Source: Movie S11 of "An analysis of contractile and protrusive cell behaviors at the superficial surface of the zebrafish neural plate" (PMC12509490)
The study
The authors use live confocal imaging and serial block face electron microscopy in zebrafish embryos, at about 10 to 12 hours post-fertilization in the prospective hindbrain, to examine cell behaviors at the neural plate surface during the transition from neural plate to neural keel.

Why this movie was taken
It belongs to the part on the relationship between the neural plate and the enveloping layer (EVL), a thin, squamous, non-neural epithelium covering it. The view is a transverse section through the left-hand side of the neural plate and overlying EVL. EVL cells are at the top of the tissue; the midline lies toward the right. Cell membranes are magenta and nuclei cyan; the exact reporters, genotype and stage are not stated for this movie, and no treatment is mentioned. Single panel, 20 frames, one every 5 min (about 95 min in all). The caption gives a 5 µm scale bar, but none is evident in the first and last frames.

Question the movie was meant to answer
How are the EVL and neural plate positioned relative to each other, and what, if any, movement does each layer show over time?

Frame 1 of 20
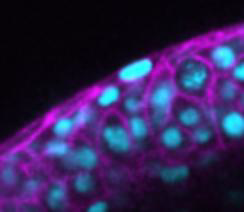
The prospective hindbrain here is two tissues stacked together: the enveloping layer (EVL), a thin squamous sheet facing the outside, and beneath it the much thicker neural plate. In zebrafish, neural plate cells converge toward the midline and then internalise to build a solid neural keel, helped by apical constriction and by protrusive activity. The EVL is non-neural and remains as a cover, so the movie asks whether it is carried medially with the plate or whether the plate slides beneath it.

At the start the layers are closely apposed, with no clear gap between the membrane-labelled EVL and the cells below. A strongly labelled, flattened nucleus lying along the outer contour almost certainly belongs to an EVL cell, and makes a useful landmark for that layer. Below it, neural plate nuclei sit at several depths and some cells are elongated toward the surface. One of these tapers to a narrow tip under the EVL, which could reflect apical narrowing or just an oblique section. Medial to it, a large rounded cell holds a mottled nucleus, probably condensing chromatin before division. The dim, deepest nuclei may be underlying mesoderm. One frame cannot show movement, so relative motion is still open.

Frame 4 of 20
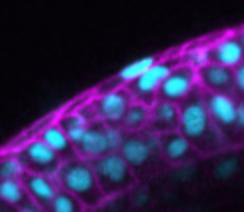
The two layers are beginning to separate in their movement: neural plate cells shift toward the midline while the EVL above stays almost put. Over these 15 minutes the flattened EVL nucleus moves by less than a tenth of its length. The plate starts slowly and picks up speed: nuclei that can be matched advance only about an eighth of an EVL nuclear length in the first 5 minutes, but about a third to 0.4 in the last 5, at superficial and deeper levels alike. A strongly labelled plate nucleus now lies directly beneath the EVL nucleus. The plate therefore seems to slide under its cover, as expected if convergence is driven within the plate and adhesion to the EVL is loose enough to allow slip, although the layers remain closely apposed. Acceleration at this stage has been measured before: lateral hindbrain plate cells speed up toward the midline between 10 and 11.5 hours [PMC6372647].

Many nuclei are replaced between time points, probably because cells also cross the section plane. The large rounded cell shrinks to a small profile and is then lost, so the division suspected earlier cannot be confirmed. One EVL nucleus over so short a time is still limited evidence.

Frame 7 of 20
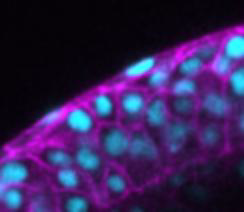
The neural plate is sliding medially faster beneath a nearly stationary EVL, and the case for slip is now stronger. The strongly labelled nucleus that lay under the EVL nucleus moves clear of it within 5 minutes and, with its medial neighbour, advances by more than one EVL nuclear length in 10 minutes. The EVL nucleus shifts by only about a tenth of that. A second flattened nucleus enters the section on the lateral EVL and then moves little, suggesting that the whole sheet, not just one cell, is left behind.

Lateral plate nuclei follow the same path, their step growing from about half an EVL nuclear length per 5 minutes to about two-thirds. Deeper nuclei move almost as fast as superficial ones, so the plate gathers speed together through the depth visible here. Because the superficial cells are not slowed relative to those below, EVL contact is not holding them back noticeably. Contacts between the layers are probably weak or quickly renewed, since no gap opens. Medial superficial matches become uncertain in the last 5 minutes as nuclei leave the plane, and neither constriction nor protrusions can be resolved here.

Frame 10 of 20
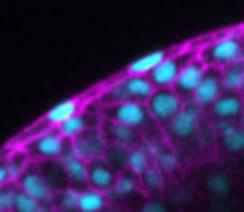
Convergence continues at a steady pace, and the superficial neural plate now moves as a coherent row under the EVL. Four neighbouring nuclei can be followed through all 15 minutes; they keep their order and roughly their spacing while advancing about two EVL nuclear lengths. One starts lateral to the medial EVL nucleus, passes directly beneath it and emerges on its midline side, the clearest sign yet that the layers slip. Another plate nucleus slides under the lateral EVL nucleus.

The EVL is not wholly still: its two nuclei shift medially together by about a quarter of a nuclear length, with constant spacing. That could be weak drag from the plate or whole-embryo drift, but it is only about an eighth of the plate's movement. The lateral EVL nucleus strengthens, probably because more of it enters the section.

A deeper nucleus, matched less securely, follows nearly as fast, so there is little shear within the plate; most of the slip occurs at the plate–EVL interface, where no gap opens.

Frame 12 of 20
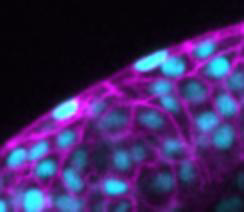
Convergence continues through the plate while the EVL still lags, so slip at their interface persists. Over these 10 minutes, a neural plate nucleus beneath the medial EVL nucleus moves to its midline end, about one EVL nuclear length. The two EVL nuclei creep medially by only about a tenth to a seventh of a length, keeping their spacing. Nuclei one or two rows deeper also advance, some nearly as fast and the deepest matched one somewhat slower, suggesting modest shear within the plate.

The superficial row is less rigid than I described: one cell's nucleus closes on its medial neighbour and rises to lie superficial to it, with membrane between them, so cells rearrange locally as they converge. Long membranes running roughly perpendicular to the surface suggest elongated cells below. A strongly labelled nucleus gives way to two smaller ones, but it is smooth and oval 5 minutes earlier, with no rounded cell or condensed chromatin, so neighbouring nuclei entering the section are more likely than a division.

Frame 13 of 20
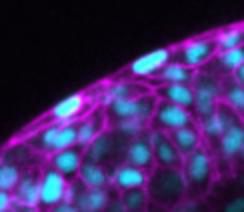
The neural plate keeps converging beneath an almost fixed EVL, with slip at their interface as fast as before. In these 5 minutes the plate nucleus at the midline end of the medial EVL nucleus moves clear of it, travelling roughly two-thirds of an EVL nuclear length. Beneath the lateral EVL nucleus, one plate cell passes medially and its lateral neighbours follow.

The medial EVL nucleus stays put, while the lateral one edges medially by about a tenth of a length. The slow EVL creep is therefore not uniform, as whole-embryo drift alone would be, though a shift this small could also be a change in the section through the nucleus.

Nuclei several rows down advance about half a length, slightly less than the superficial ones, again suggesting modest shear within the plate. Two lateral nuclei now nearly touch, probably from local crowding as cells rearrange, although one may be newly in section. The layers remain apposed, so the slip does not require detachment.

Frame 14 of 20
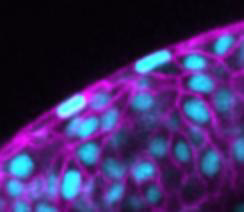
The neural plate keeps converging under a slowly creeping EVL, and its movement now looks graded with depth. In these 5 minutes, superficial plate nuclei travel about two-thirds of an EVL nuclear length toward the midline. Several deeper ones cover only about a third to a half, which strengthens the case for modest shear within the plate. Lateral deep cells nearly keep pace, so the gradient is not uniform.

Both EVL nuclei shift medially by less than a tenth of a length, keeping their spacing. This weakens my earlier suggestion that the EVL creeps unevenly; weak drag or whole-embryo drift would both fit.

The two crowded lateral plate nuclei pass medially together beneath the lateral EVL nucleus and their neighbour stays just ahead, so these cells travel as a group. A faint nucleus now lies against the EVL, just medial to the lateral EVL nucleus, probably a superficial plate cell whose nucleus has entered the section.

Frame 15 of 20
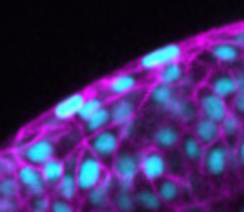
The neural plate still converges faster than its cover, but the EVL no longer moves as one unit. The medial EVL nucleus shifts toward the midline by about a quarter of its length, while the lateral one stays put or edges slightly back, so their spacing widens. Whole-embryo drift alone cannot explain this, and it revives the uneven creep I set aside last time: local drag, stretch of the sheet or nuclear repositioning within its cell would fit.

The faint nucleus against the EVL advances about three-quarters of an EVL nuclear length and brightens, so it travels with the plate, supporting its identity as a superficial plate cell. In the crowded pair, the lateral partner appears to move superficially, another local rearrangement.

Deep lateral nuclei move about half a length, but deep medial ones only a sixth to a third. Shear is therefore clearer medially, and lateral deep cells are closing on those ahead, as expected in a narrowing plate.

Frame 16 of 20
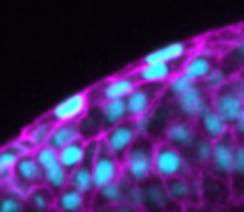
The plate's surface layer now outpaces both the EVL above and the cells beneath, so shear within the plate is clearer. The plate nucleus lying against the EVL advances almost a full EVL nuclear length in 5 minutes and ends directly beneath the medial EVL nucleus. This stacking strongly supports its identity as a superficial plate cell. In the crowded pair, the more superficial nucleus moves about as far, while its deeper partner covers just over half a length and ends up below it. This could be one cell sliding past another, or nuclei shifting within elongated cells. Most matched deeper nuclei move only about a third to a half.

The medial EVL nucleus creeps about a tenth of a length and the lateral one stays fixed, so their spacing widens slightly again. Weak drag stretching the EVL locally is possible, but nuclear repositioning would also fit. The medial EVL nucleus looks thinner over the plate nucleus, perhaps from compression or a change of section.

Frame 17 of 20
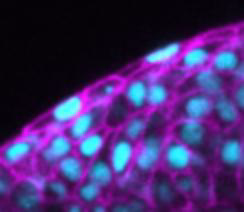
The neural plate keeps sliding under the EVL, and its surface cells remain the fastest part. The plate nucleus that lay directly beneath the medial EVL nucleus has probably moved clear on its midline side, slightly more than one EVL nuclear length in 5 minutes. Superficial nuclei ahead of and behind it advance about two-thirds to four-fifths of a length. Lateral deep cells cover about half to two-thirds, but deep medial ones only a third, so lateral cells are still packing in behind slower ones.

Both EVL nuclei hold position or edge slightly laterally at nearly constant spacing. The recent medial creep was therefore not sustained, which weakens progressive stretching of the sheet. The medial nucleus stays thin without a plate nucleus beneath it, making local compression less likely.

Sharper membranes, probably from a slight change of section, show flattened cell profiles against the plate without a gap. The superficial member of the crowded pair cannot be followed securely, so whether it completed its passage past its partner is unresolved.

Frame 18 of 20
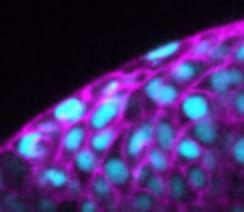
The neural plate keeps converging beneath an EVL that barely moves, so slip at their interface persists. Both EVL nuclei stay within a tenth of a length of their previous positions, supporting my view that the earlier medial creep was not sustained. A small nuclear profile in the thin surface cell between them brightens but also stays put. It is probably the edge of a third EVL nucleus entering the section, which would mean another cell of the sheet is stationary.

Beneath the lateral EVL nucleus, a plate nucleus emerges on its midline side, having travelled about three-quarters of an EVL nuclear length. Most matched deeper nuclei cover only about a third to a half, so the surface layer still leads.

Two plate nuclei between the EVL landmarks now appear to touch, perhaps the same neighbours packed closer, but a newly sectioned nucleus would look similar. The superficial nuclei medial to the EVL nucleus dim and cannot be tracked reliably, probably because they leave the plane.

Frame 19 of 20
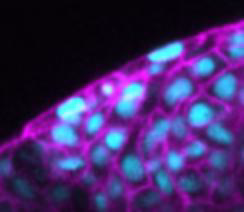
The neural plate continues to slide medially beneath an almost stationary EVL, with its surface layer still leading. Plate nuclei nearest the EVL advance about half to four-fifths of an EVL nuclear length, while most matched deeper ones cover about two-fifths to half. One strongly labelled deeper nucleus medial to the EVL landmarks moves only about a sixth of a length medially and shifts slightly inward; one step cannot show internalisation.

The two flattened EVL nuclei stay within about a tenth of a length. The small profile between them sharpens but does not move medially with the plate, which places it in the EVL. It remains round and a fraction of its neighbours' size, so the grazed edge of a third EVL nucleus or a compact nuclear fragment would both fit.

The medial EVL nucleus is thicker again even though a small nuclear profile, probably a superficial plate cell entering the section, lies beneath it. Its earlier thinning was therefore probably a sectioning effect. The touching plate nuclei now form one elongated profile, so they may be overlapping neighbours or a single lobed nucleus. Behind them, another nucleus now appears as two stacked parts, without clear evidence of division.

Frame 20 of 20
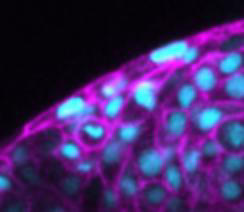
The neural plate continues to converge beneath a nearly fixed EVL, while one of its cells is dividing. The small nucleus under the medial EVL nucleus has probably passed to its midline end, about one EVL nuclear length in 5 minutes, whereas the flattened EVL nuclei and the small profile between them move a tenth or less. Other superficial plate nuclei advance about 0.7 to 0.8 of a length and most deeper ones about a third to half.

Just medial to and below the lateral EVL nucleus, a plate cell is now round, with compact, bar-like chromatin surrounded by clear cytoplasm. It is probably in prometaphase or metaphase; chromatids have not visibly separated. A second large cell, deeper and nearer the midline, also has a circular outline, but its nucleus is still broad and only dimly textured, so it may be rounding before division. Neither rounded cell is followed beyond this frame, so whether mitosis slows convergence locally remains open.

The elongated profile appears to resolve into two separate nuclei, favouring overlapping neighbours, while the stacked one becomes a single compact profile, arguing against division there. Across the movie, the EVL creeps slightly but is largely left behind, without visible detachment.

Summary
The prospective hindbrain narrows as neural plate cells converge toward the midline beneath a squamous EVL that is largely left behind. The plate first gathers speed, from about an eighth of an EVL nuclear length in the first 5 min to about two-thirds per 5 min by 30 min, and then roughly holds that pace. This resembles the published acceleration of lateral hindbrain plate cells between 10 and 11.5 hours [PMC6372647]. From 30 to 45 min, four neighbouring superficial nuclei kept their order while advancing about two EVL nuclear lengths, and one passed completely beneath the medial EVL nucleus. From about 55 min, plate cells also rearranged locally. From 65 to 80 min, superficial cells generally outpaced deeper ones, especially medially, so shear within the plate added to slip at the EVL interface. At 95 min one plate cell was in mitosis, with compact chromatin. The layers stayed apposed throughout, so their contacts are probably weak or rapidly renewed. Convergence by directed migration, apical constriction or protrusions would fit known zebrafish neurulation, but the movie does not resolve which mechanism drives it, or show internalisation.

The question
The EVL lies directly over the neural plate as a thin cover, without a visible gap. The plate moves medially throughout, slowly at first; after about 30 min its superficial nuclei typically cover two-thirds to four-fifths of an EVL nuclear length per 5 min. Summed over 95 min, the plate advances roughly ten EVL nuclear lengths, whereas the medial EVL nucleus creeps only about one. The EVL is therefore slow rather than fixed, and whole-embryo drift may contribute. EVL nuclei were also largely immobile over the converging plate in earlier work [PMC4022452]. The movie answers the question clearly for relative position and motion in this section; frames 7–10, 12–13 and 15–17 show the slip best. It answers only partly for the whole tissue: few EVL nuclei are visible, and many plate nuclei leave the plane.

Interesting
First, surface plate cells come to lead deeper ones: early on the two move almost together, but in several later steps deeper nuclei cover only about two-thirds to four-fifths of the superficial distance. The curvature of the embryo would account for only about a tenth of that difference. Force could be generated superficially, deep cells could meet resistance, or deep medial cells could be slowing first, since medial plate cells are known to slow after 11 hours [PMC6372647]. Simple drag from the mesoderm is not obvious, because plate and mesoderm were found to converge at matched angular speeds [PMC4022452]. I am moderately confident of the lag, less so of its cause; three-dimensional nuclear tracking, with mosaic disruption of superficial or deep cells, would test it.

Second, the two EVL nuclei end about 15% farther apart than at 45 min, mostly because of a change at 70–75 min. My earlier doubt about progressive stretch still holds, but the added spacing was kept. Local EVL stretch from drag or tension is possible, as are nuclear repositioning and sectioning. The slow creep might also be partly active: in electron micrographs from the same study, EVL cells extend thin basal protrusions medially into this interface. Confidence is low; tracking EVL junctions and measuring recoil after laser cuts would help distinguish these.

Third, a plate cell rounds up for mitosis near the surface in the last frame. Division could loosen local packing and help neighbours rearrange, or briefly hold them up; the movie ends too soon to tell. I am confident of mitosis, but not of either role; faster volumetric imaging, with and without a division block, would test it.

